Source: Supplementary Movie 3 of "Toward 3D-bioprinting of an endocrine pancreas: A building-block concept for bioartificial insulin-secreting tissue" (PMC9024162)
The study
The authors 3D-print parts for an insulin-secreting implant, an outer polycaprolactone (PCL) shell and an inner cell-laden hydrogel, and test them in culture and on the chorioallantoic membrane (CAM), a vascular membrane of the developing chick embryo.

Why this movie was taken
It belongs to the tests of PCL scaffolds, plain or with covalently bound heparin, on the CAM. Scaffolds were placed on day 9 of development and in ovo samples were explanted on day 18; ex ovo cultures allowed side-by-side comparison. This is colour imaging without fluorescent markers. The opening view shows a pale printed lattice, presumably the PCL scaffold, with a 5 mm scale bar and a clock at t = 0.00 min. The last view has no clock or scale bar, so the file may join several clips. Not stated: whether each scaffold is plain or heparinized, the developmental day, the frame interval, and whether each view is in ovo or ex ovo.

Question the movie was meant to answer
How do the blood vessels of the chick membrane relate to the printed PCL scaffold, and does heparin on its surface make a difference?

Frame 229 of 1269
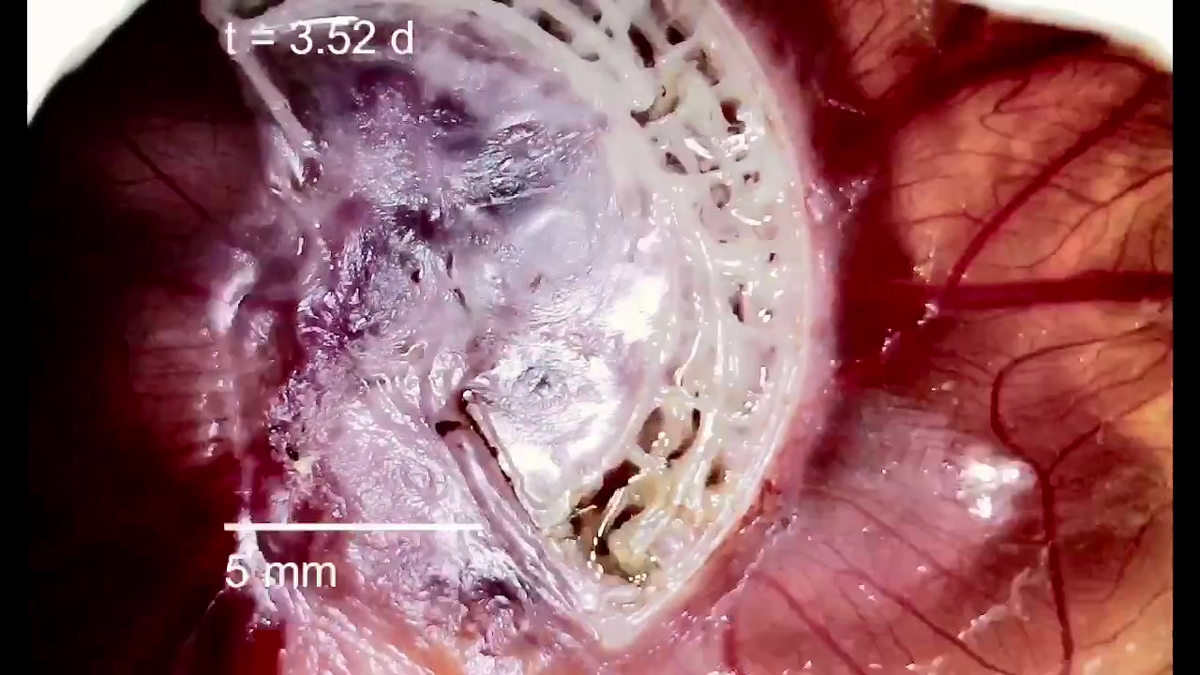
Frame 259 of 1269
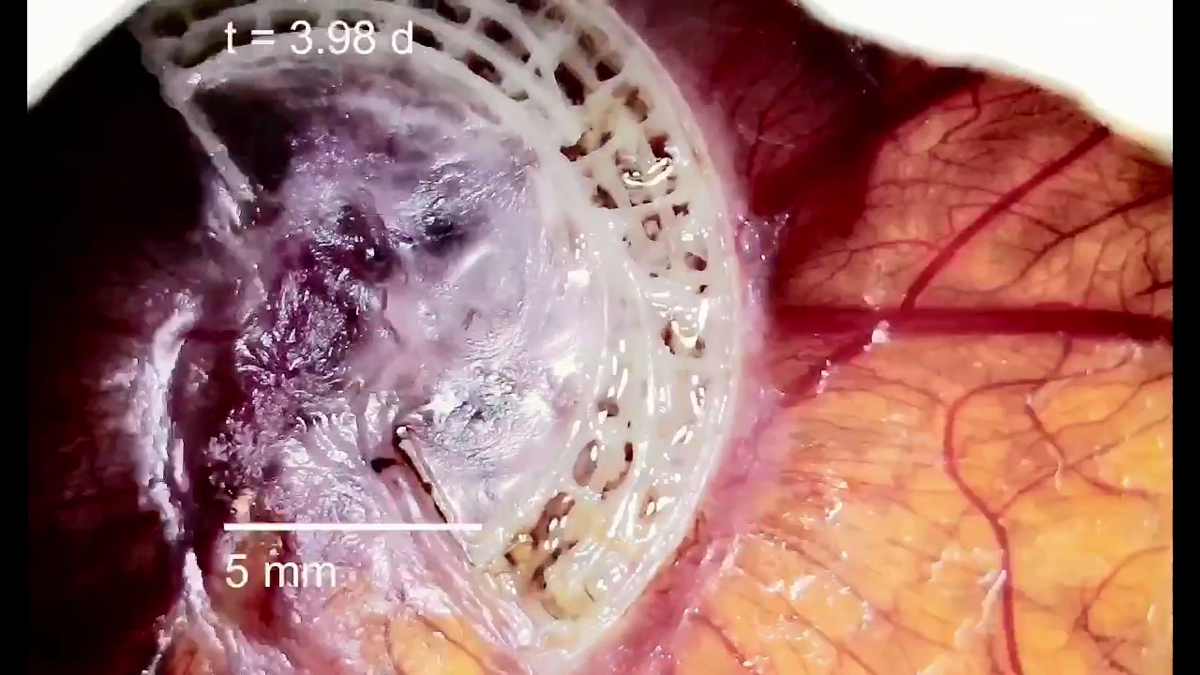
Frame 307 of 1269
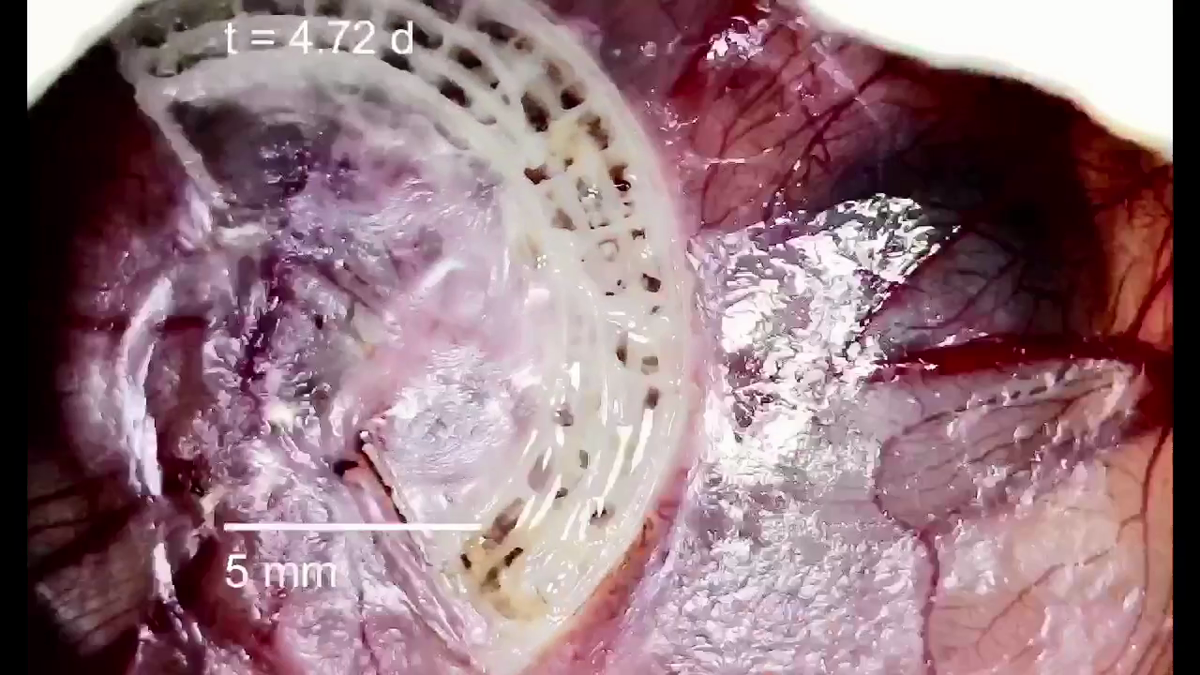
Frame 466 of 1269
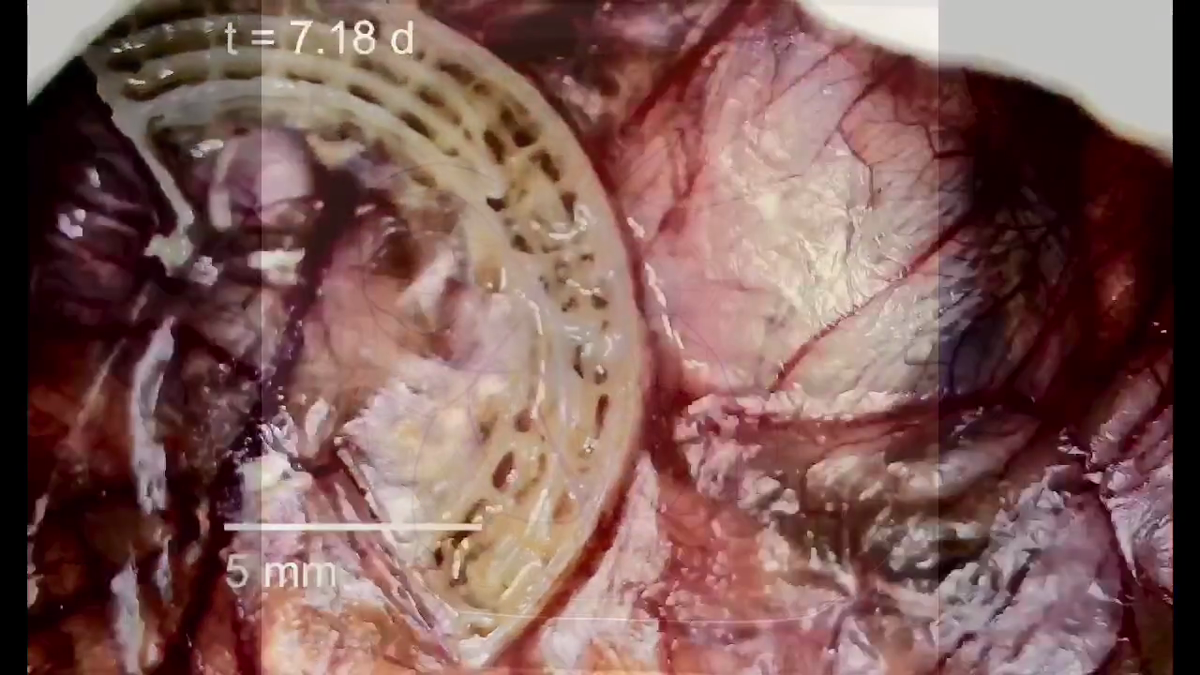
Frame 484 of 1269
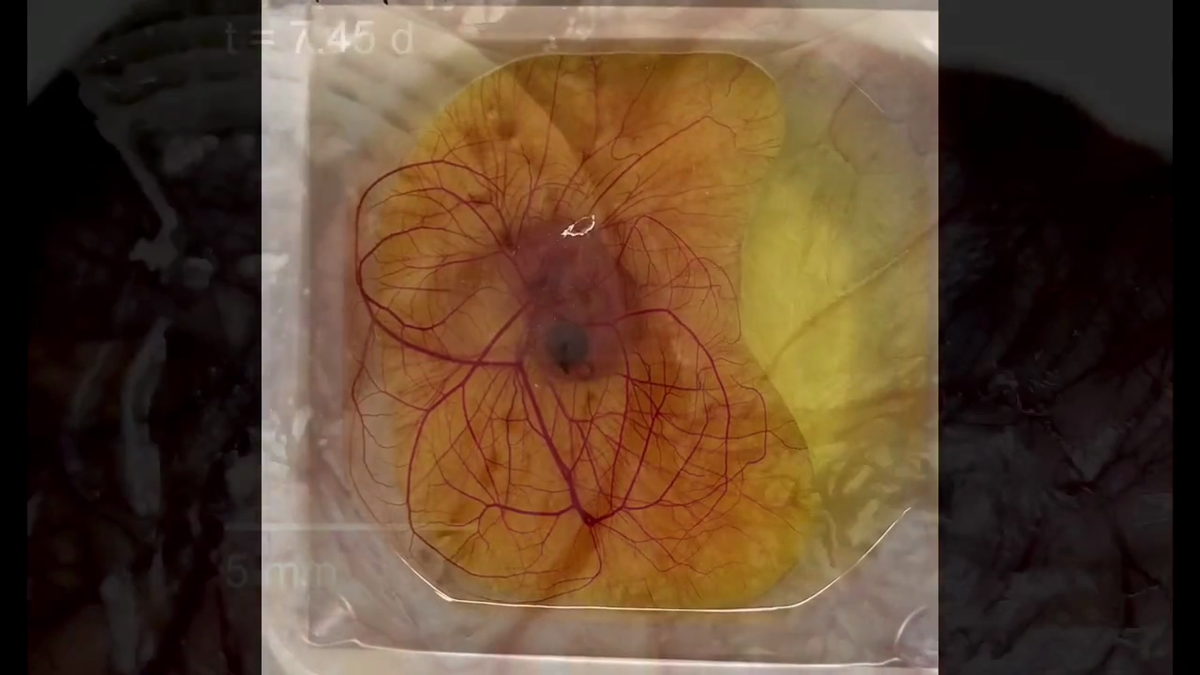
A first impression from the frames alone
Fine vessels on the outer wall become a continuous dark red band. Seen: a branched red strip on the wall rides with the strut, is joined by a hairpin vessel after about 4.1 d, and becomes a continuous dark red rim by about 5.5 d, while no vessel clearly enters the pores. Inference: host tissue may adhere to the polymer and vascularise along the wall before entry. Alternatives are a fold of existing membrane gathered against a moving strut, congestion of compressed vessels, or bleeding along the wall. A retreating wall piling up membrane should thicken the band in step with displacement.

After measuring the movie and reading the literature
Red rim on implant wall darkens late
In one egg, a branching vessel-like pattern rides on the outer wall of a printed implant for days before about 2 mm of that wall turns dark red, and the darkening comes within about a day after the implant has stopped travelling; whether the red is pooled blood, new vessels or tissue seen more clearly was not tested.

Not tested, and needed: vessel perfusion, sections of the wall, a second egg, and plain against heparinised PCL. The cause of the darkening is therefore open.

A printed PCL half-ring sits on a chick membrane for about 7.5 days. The first reader saw a branched red strip on its lower outer wall become a dark red rim, and suggested tissue adheres and vascularises along the wall before entry.

The structures are real in this one scaffold. A Y-shaped branched structure rides on the wall with a hairpin vessel above it. By eye the Y is clear by 2.7 d, earlier than reported. A match allowing rotation and stretch beats six decoys clearly at 6 of 6 frames from 3.5 to 5.0 d, only narrowly at the two earlier frames, moderately to 6.1 d and not usefully later. The hairpin is faint at 3.9 d and sharp by 4.2 d; growth, sliding and focus cannot be separated.

The dark rim is a later event. Green absorbance against the white strut stays at 0.29-0.34 from 2.5 to 5.0 d, then reaches 0.70-0.86 by 6-7 d at a near-constant width of about 0.5 mm. Half-rise falls at 5.7-5.9 d in 7 of 7 bins over 2 mm. Of seven bins nearer the tip, one is earlier, four rise at 5.8-6.2 d and two not at all. No creeping front is seen in the dark part; slow spread toward the tip is possible.

The reader's own test was that gathered membrane should thicken the band with displacement. The scaffold travels about 3.5 mm with little change (a weak trend, p = 0.014), then makes no net progress while absorbance doubles. This argues against gathering as the main cause, but travel is measured against the camera, not the membrane.

The change is colour-selective, so simple shadow is unlikely. The right-hand membrane shows no matching step, although a smaller window there did gain dark-red pixels. Nearby membrane began to whiten about 1.5 d earlier. Inference: blood collects in or beside an existing cuff (50%). Clearing of a hazy layer (25%) and new vessels (12%) remain.

The paper gives no time course. Fig. 4c shows, unremarked, a red strip along the outer edge with branched vessels on struts. Its supplement text reports bleeding around heparinised PCL; those pictures could not be opened. CAM is known to contract toward irritants, so old vessels pass for new (PMC3496524). No other movie shows a CAM with a scaffold. A modest, cautionary result.

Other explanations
1. Optical unveiling, about 25%. A milky layer over the strip clears, thins or tilts and tissue already red looks darker. For: view tilts; strip hazy at frames 259-325; readings couple to motion. Against: stable strut reference; width steady. Not excluded.

2. New vessels growing along the wall until they merge (reader's reading), about 12%. For: branched vessels lie on the wall; explants show fine branched vessels on struts (Fig. 4c). Against: no advancing tip seen; half-rise synchronous in 7 of 7 bins over 2 mm. But the lower bins do lag, and about 19 um per pixel with compression would hide a capillary bed.

3. Fold gathered by the moving wall as cause of darkening, about 8%. Against: OD flat over about 3.5 mm of travel, then doubles without net travel; no widening. For: over frames 150-330 OD is weakly higher as the scaffold advances (rho -0.32 with x, p = 0.014), and travel is in camera coordinates, not wall against membrane. Gathering may have laid the strip down.

4. Shadow or exposure drift, about 5%. Against: stable strut and colour-selective change; no step in the right membrane.

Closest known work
Nearest: PMC9024162 (source, opened). Same: Fig. 4c red outer strip and branched wall vessels; bleeding around heparinised PCL. Left as new: only the order and timing in one egg (pattern on wall first, local darkening about 3 days later without net travel).

- PMC3496524 (passages opened): CAM contracts toward irritants, giving patterns mistaken for new vessels; old and new vessels hard to separate. Same caution; gel on mesh, no wall time-lapse.
- PMC8074929 (passages opened): CAM begins to cover the edge of seeded silk scaffolds at E14. Same edge coverage; no dark rim in the passages read.
- PMC10955058 (passages opened): implants drift to the shell edge, and it is unclear whether they sink into the CAM or are overgrown. Same ambiguity; no wall rim in the passages read.

Eight searches turned up no timed wall rim in titles or abstract openings; this is not proof of absence.

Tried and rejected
- First scaffold track hit its 25 px search limit and slipped near frame 334. Replaced by a wide-window track; two boxes agree, step correlation 0.99-1.0. Quantities above use the second track.
- Dark-pixel length count swamped by dark membrane before frame 250, so band length before then is unmeasured.
- Edge detection fails before about frame 150 and on the upper wall after about 247; the upper wall therefore gives no control.
- Rigid Y match fails from frame 283; the deformable match supports identity to 325, moderately to 397, not after 420.
- Whole-field difference as activity confounded by glare.
- Absorbance of the large vessel fell, G 1.63 at frame 289 to 1.16 at 451; the mask is thresholded, so it is not a clean control.
- Supplement pictures could not be opened.

